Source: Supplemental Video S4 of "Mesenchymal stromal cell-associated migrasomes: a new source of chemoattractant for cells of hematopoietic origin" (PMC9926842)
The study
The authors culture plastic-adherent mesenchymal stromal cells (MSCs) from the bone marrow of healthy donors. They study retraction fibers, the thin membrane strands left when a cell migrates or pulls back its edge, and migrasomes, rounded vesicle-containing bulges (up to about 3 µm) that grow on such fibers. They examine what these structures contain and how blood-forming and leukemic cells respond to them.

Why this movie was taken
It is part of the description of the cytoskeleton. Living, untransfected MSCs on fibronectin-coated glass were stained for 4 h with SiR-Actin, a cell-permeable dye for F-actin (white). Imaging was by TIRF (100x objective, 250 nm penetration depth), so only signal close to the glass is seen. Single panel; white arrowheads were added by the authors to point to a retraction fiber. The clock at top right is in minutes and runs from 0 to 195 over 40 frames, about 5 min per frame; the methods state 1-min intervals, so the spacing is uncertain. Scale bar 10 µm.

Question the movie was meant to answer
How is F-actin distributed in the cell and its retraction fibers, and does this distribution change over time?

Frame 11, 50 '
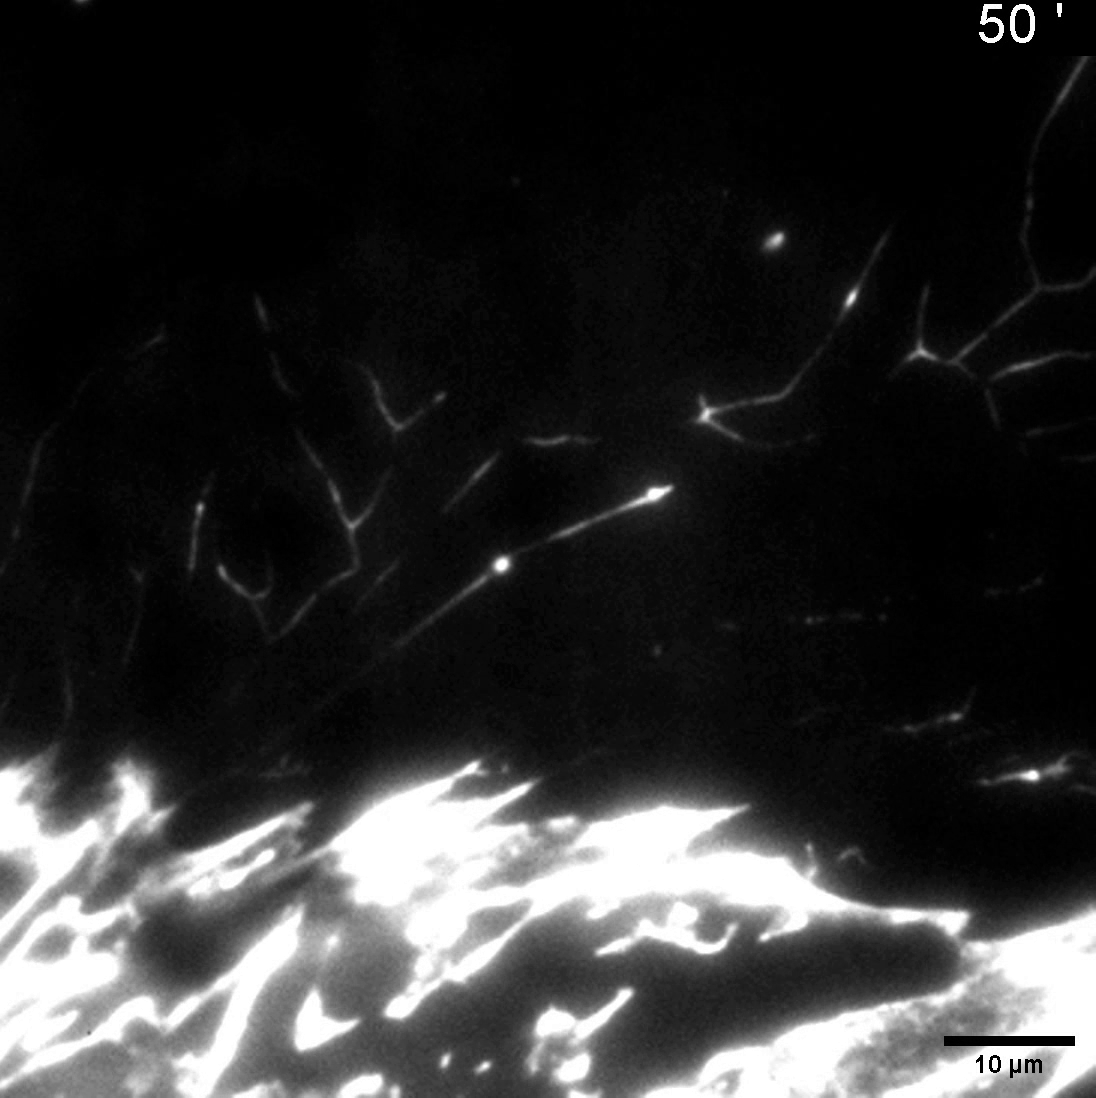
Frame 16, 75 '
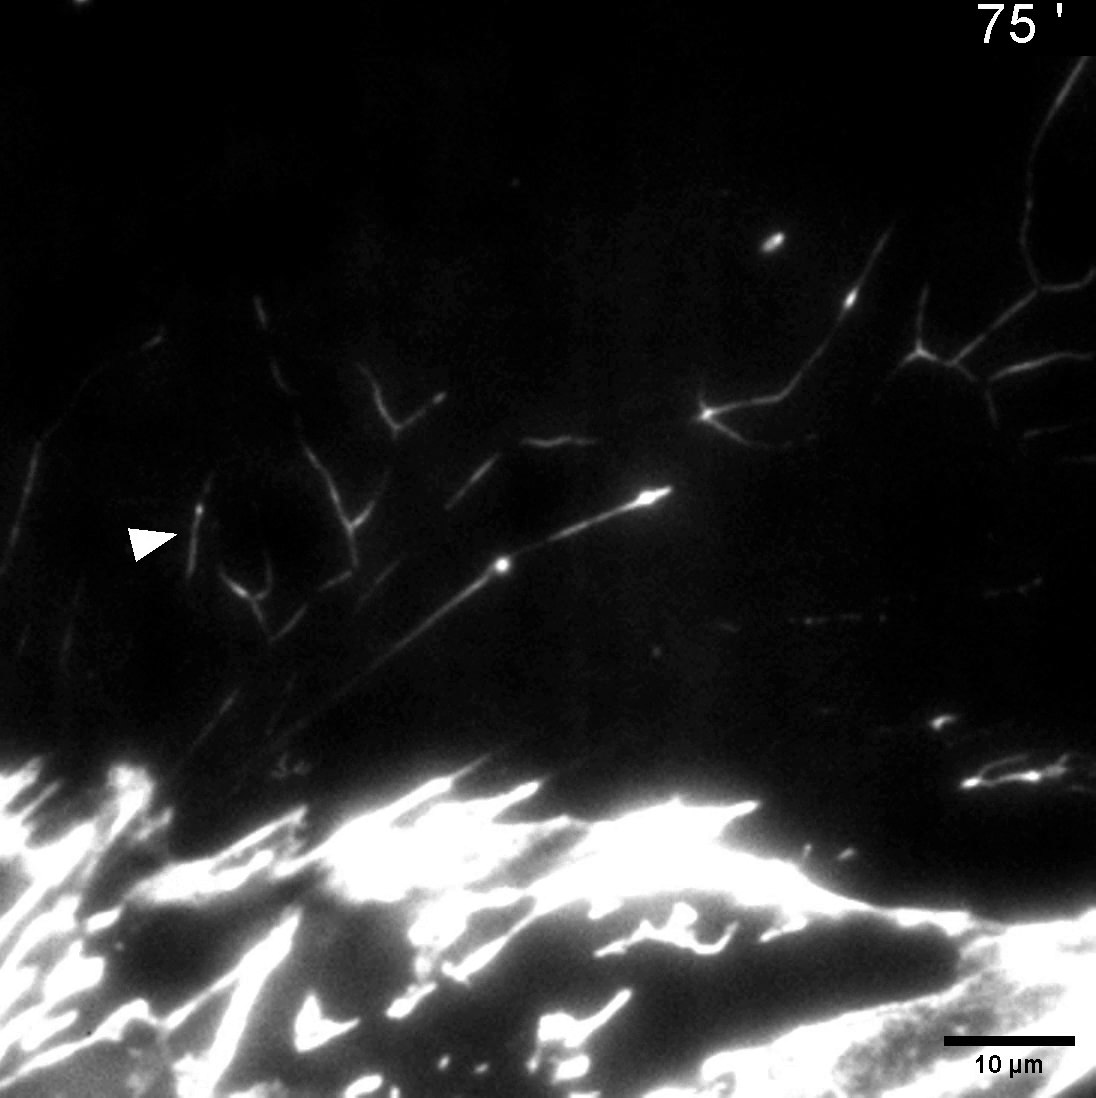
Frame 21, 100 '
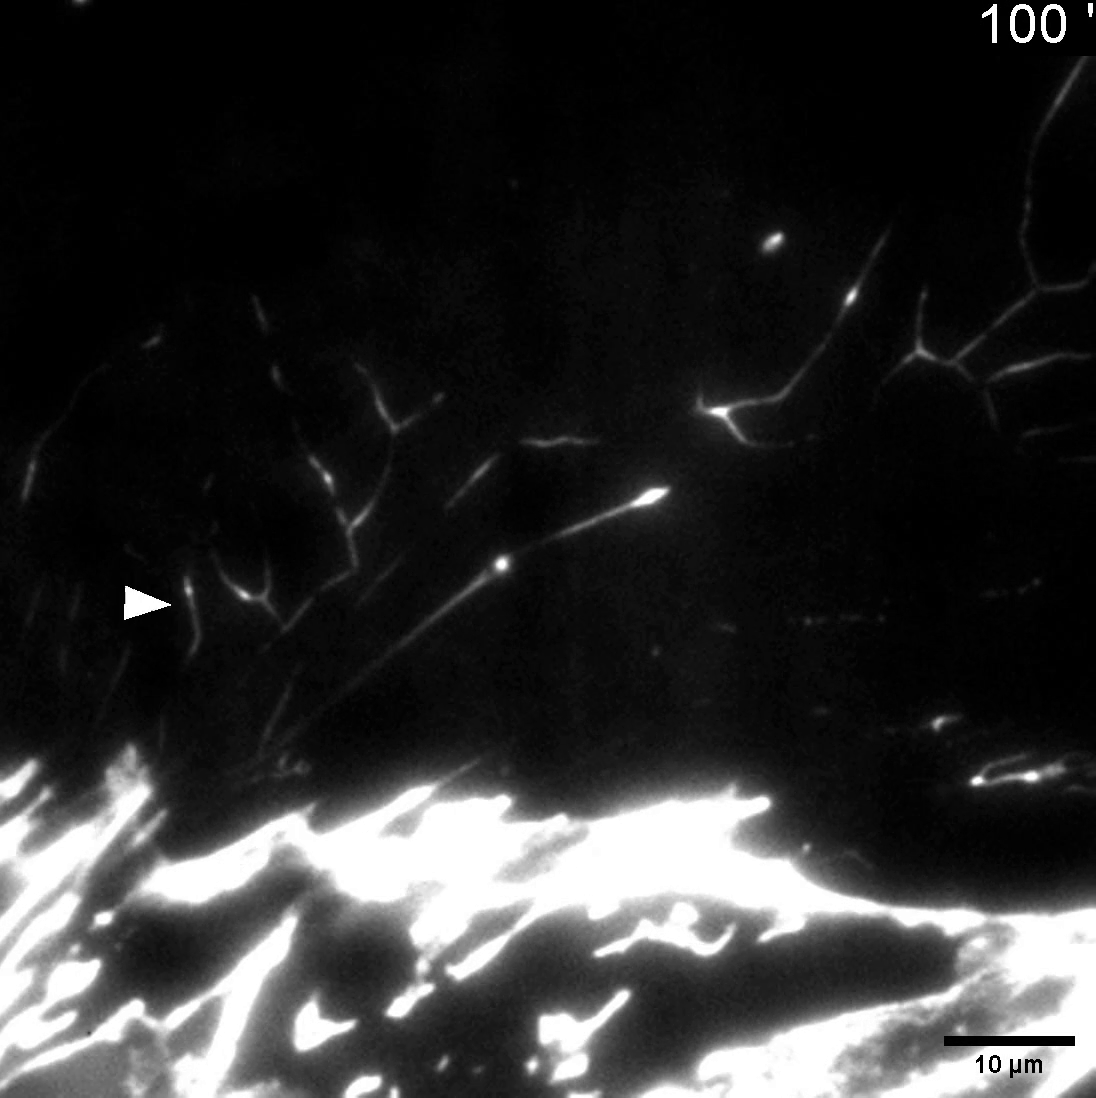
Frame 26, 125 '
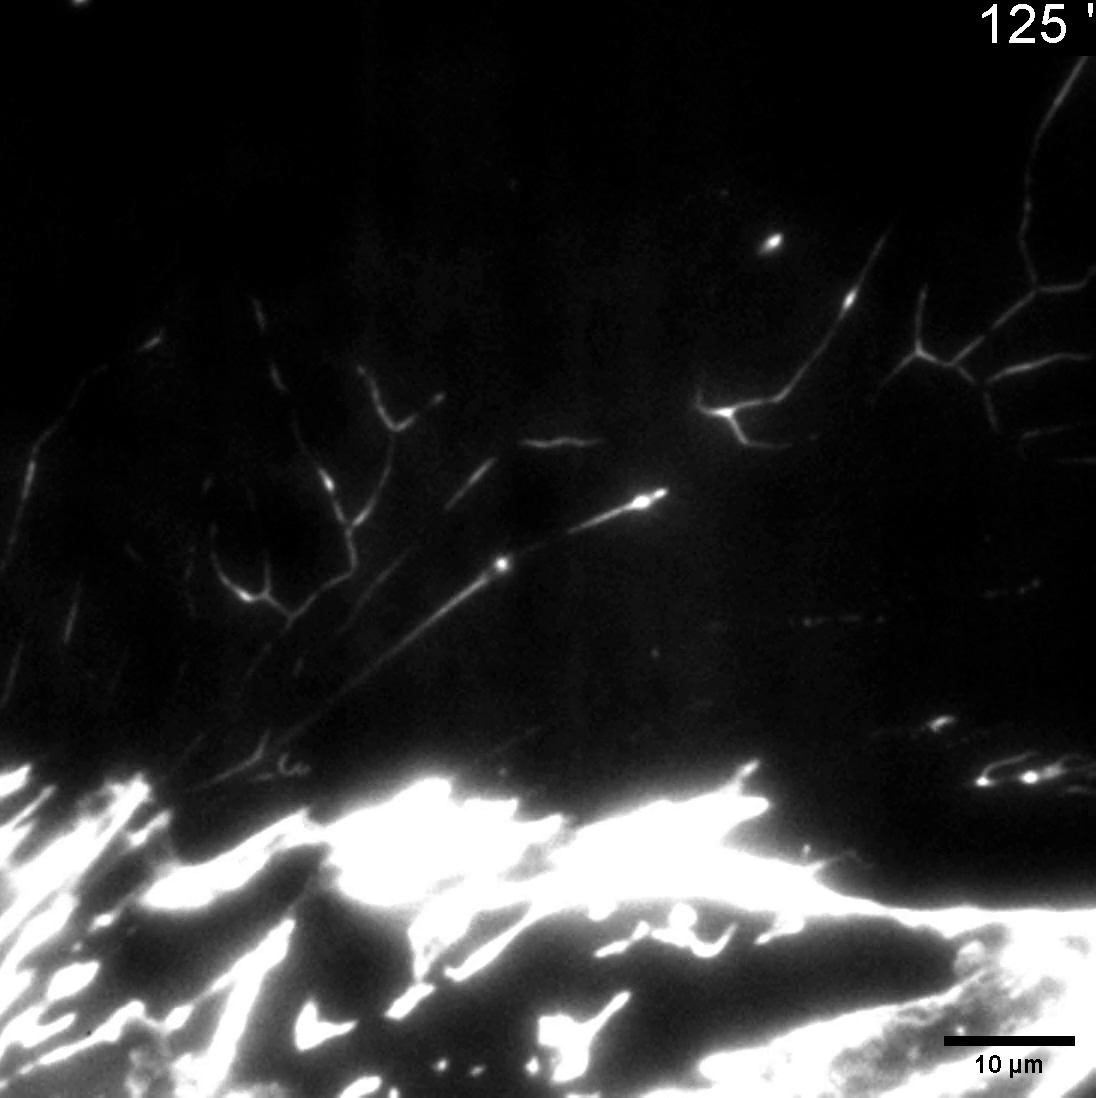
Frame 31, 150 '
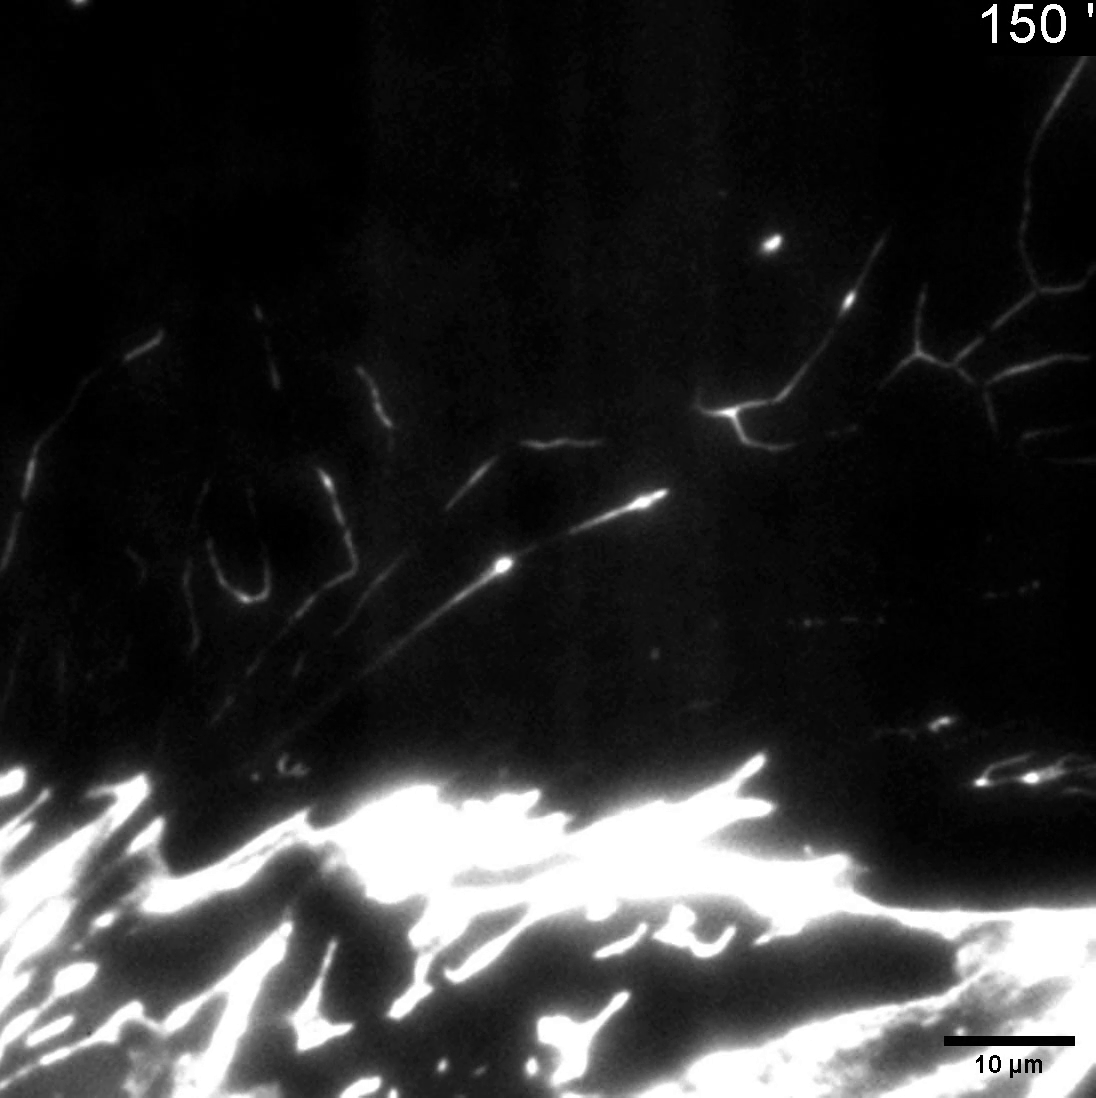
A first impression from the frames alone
One retraction-fiber track carries F-actin to the cell three times and refills between deliveries. The frames show actin lengths leaving along nearly the same bent route at about 30-40, 85-115 and 165-180 min. Faint actin reappears in the vacated route from about 125 min and gathers into a new length beside the U. A strand that detaches and recoils should not leave a reusable bent path. Inference: a membrane tube persists while filaments reassemble or slide in, gather and are pulled out, so an old fiber would act as a slow cyclic actin conveyor. The source of the refilling actin (the cell, the outer piece, or local assembly) is not visible.

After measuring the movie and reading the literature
Old cell strands send actin pieces back home
Along one thin bent strand left behind by a human stromal cell, three lengths of actin slide back to the cell by the same path, and in the one emptied stretch that could be followed new actin built up before the third length left.

No membrane dye, photoactivation, widefield channel or drug is available here, so whether the strand's membrane persists, where new actin comes from and what pulls it cannot be tested. It is one cell in one movie.

When a stromal cell withdraws its edge it leaves retraction fibers on the glass. Along one bent fiber, three lengths of F-actin slide to the cell, at frames 8-9, 19-23 and 35-37. All three round the same bend, which leaves a straight line by 1.9 µm; their paths agree to within 1-3 pixels. The second keeps its bright rear head as it travels. That is sliding along a fixed path, not recoil of a loose strand.

Motion toward the cell is not special to this fiber, but my tests disagree on how general it is. A lag correlation finds it on six of six tracks and on neither of two static strands. A stricter linking test agrees on four of six, is weak on one and fails on one. A first, looser linker saw no direction and missed the first passage. I claim four tracks.

The first reader's title overstates the refill. The first two pieces lay end to end at the start, so only one refill, before the third passage, is seen. There the emptied stretch brightens about sevenfold over ten frames, against 1.3-fold for a static spot. It fills from the outer end toward the cell, which speaks against supply from the cell. Assembly in place is my leading account at 0.35, barely ahead of feeding by faint filaments or residue: a weak signal lies just outside the stretch in frames 22-25, although it is gone while growth continues. Settling into the TIRF layer also remains open. A search for refills on the neighbours gave nothing clean and fired on controls.

The paper states 'actin transport' from this movie, and Fig. 3E marks what appear to be the first two pieces on this track. I did not find the third passage or the refill in the passages read, and the supplement text has nothing on this movie. Nearest outside the paper, actin grows from the base and retracts in cycles in nanotubes pulled from axons; in filopodia, actin freed at the tip is pulled inward while a membrane tether stays. What remains new is discrete pieces re-using one natural retraction fiber, with one refill beginning away from the cell: a new case of a known kind.

Clock, figure labels and Methods disagree on timing, so I give about 3-9 µm per frame and no speed.

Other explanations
1. Refill from the outer piece by filaments too thin to see, or growth from residue left by event 2. For: px 75-95 at 0.8-3.8 in frames 22-25, px 95-125 at 4.8 in frame 22, filling from outside toward the cell. Against: px 75-95 at about zero in frames 26-31 while the piece keeps growing. About 0.3.
2. A fiber settling into the 250 nm TIRF layer. For the movement about 0.15: pieces with a kept head translocate, which contact patches would not easily do. For the refill about 0.2: no widefield channel, cannot be excluded.
3. Strand detaches and a new one forms each time. Against: recoil should straighten the bend, which all 3 pieces follow. For: no membrane label to rule it out. About 0.1.
4. Refill from the cell. For: weak proximal-gap signal of 4-27 in frames 24-33 and one outward chain in frames 25-27. Against: px nearest the cell fill last. About 0.12.
5. Dye loading or display change: 1.3-fold against 7-fold. Under 0.05.
6. Drift or splicing: corrected; static strands give nothing. Under 0.02.

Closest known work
Nearest outside the source: PMC13578904 (opened passages). Actin in membrane nanotubes pulled from axons grows and retracts in cycles, with local build-ups drifting to the base and little actin left toward the tip. Same: repeated actin withdrawal in a persisting tube. Differs: bead-pulled axonal tethers, actin enters from the base, independent of myosin II.
What is left as new: three discrete pieces using one bend in a natural retraction fiber, and one refill that begins away from the cell.
PMC9926842 (source, opened passages): actin transport stated, 2 of the 3 pieces pictured.
PMC6689027 (opened passages): actin freed at filopodial tips is pulled in by myosin II while a membrane tether stays. Differs: filopodia, mostly after a formin inhibitor; no refill seen in the passages read.
PMC2518865 (opened passages): photoactivated actin and virus move toward the cell on filopodia or retraction fibres; flow rates of 1-5 µm/min quoted. Differs: flow, not discrete pieces or refill.
PMC8960877 (opened passages): tethers fill with F-actin from the cell, retrograde flow and twisting.
PMC9950420 (opened, actin passages): no actin movement found.
PMC10487789 (abstract only): proposes actin regeneration at relay stations along nanotubes.

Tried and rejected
Refill between every delivery: rejected, 1 refill for 3 passages. Repeats of the refill on neighbours: an automatic dark-then-bright test flagged windows on main, M, R1 and R2, none on L or LL, but also 1 on a static strand and 3 on a shifted control path, and several coincide with passages or arrowheads; not used. First motion linker: no direction found and event 1 missed; replaced by a mirrored-rule test, which I wrote after seeing the first fail, so it is not independent. R2 fails it and LL is weak. The earlier claim that all five neighbours carry pieces toward the cell is withdrawn. Cyclic period not claimed (3 passages). Absolute speed not claimed (three conflicting time bases). Authors' arrowheads cross main and M in frames 12-23. Bleaching, drift and clipping of the dark gaps rejected. A first script failed on a missing module.

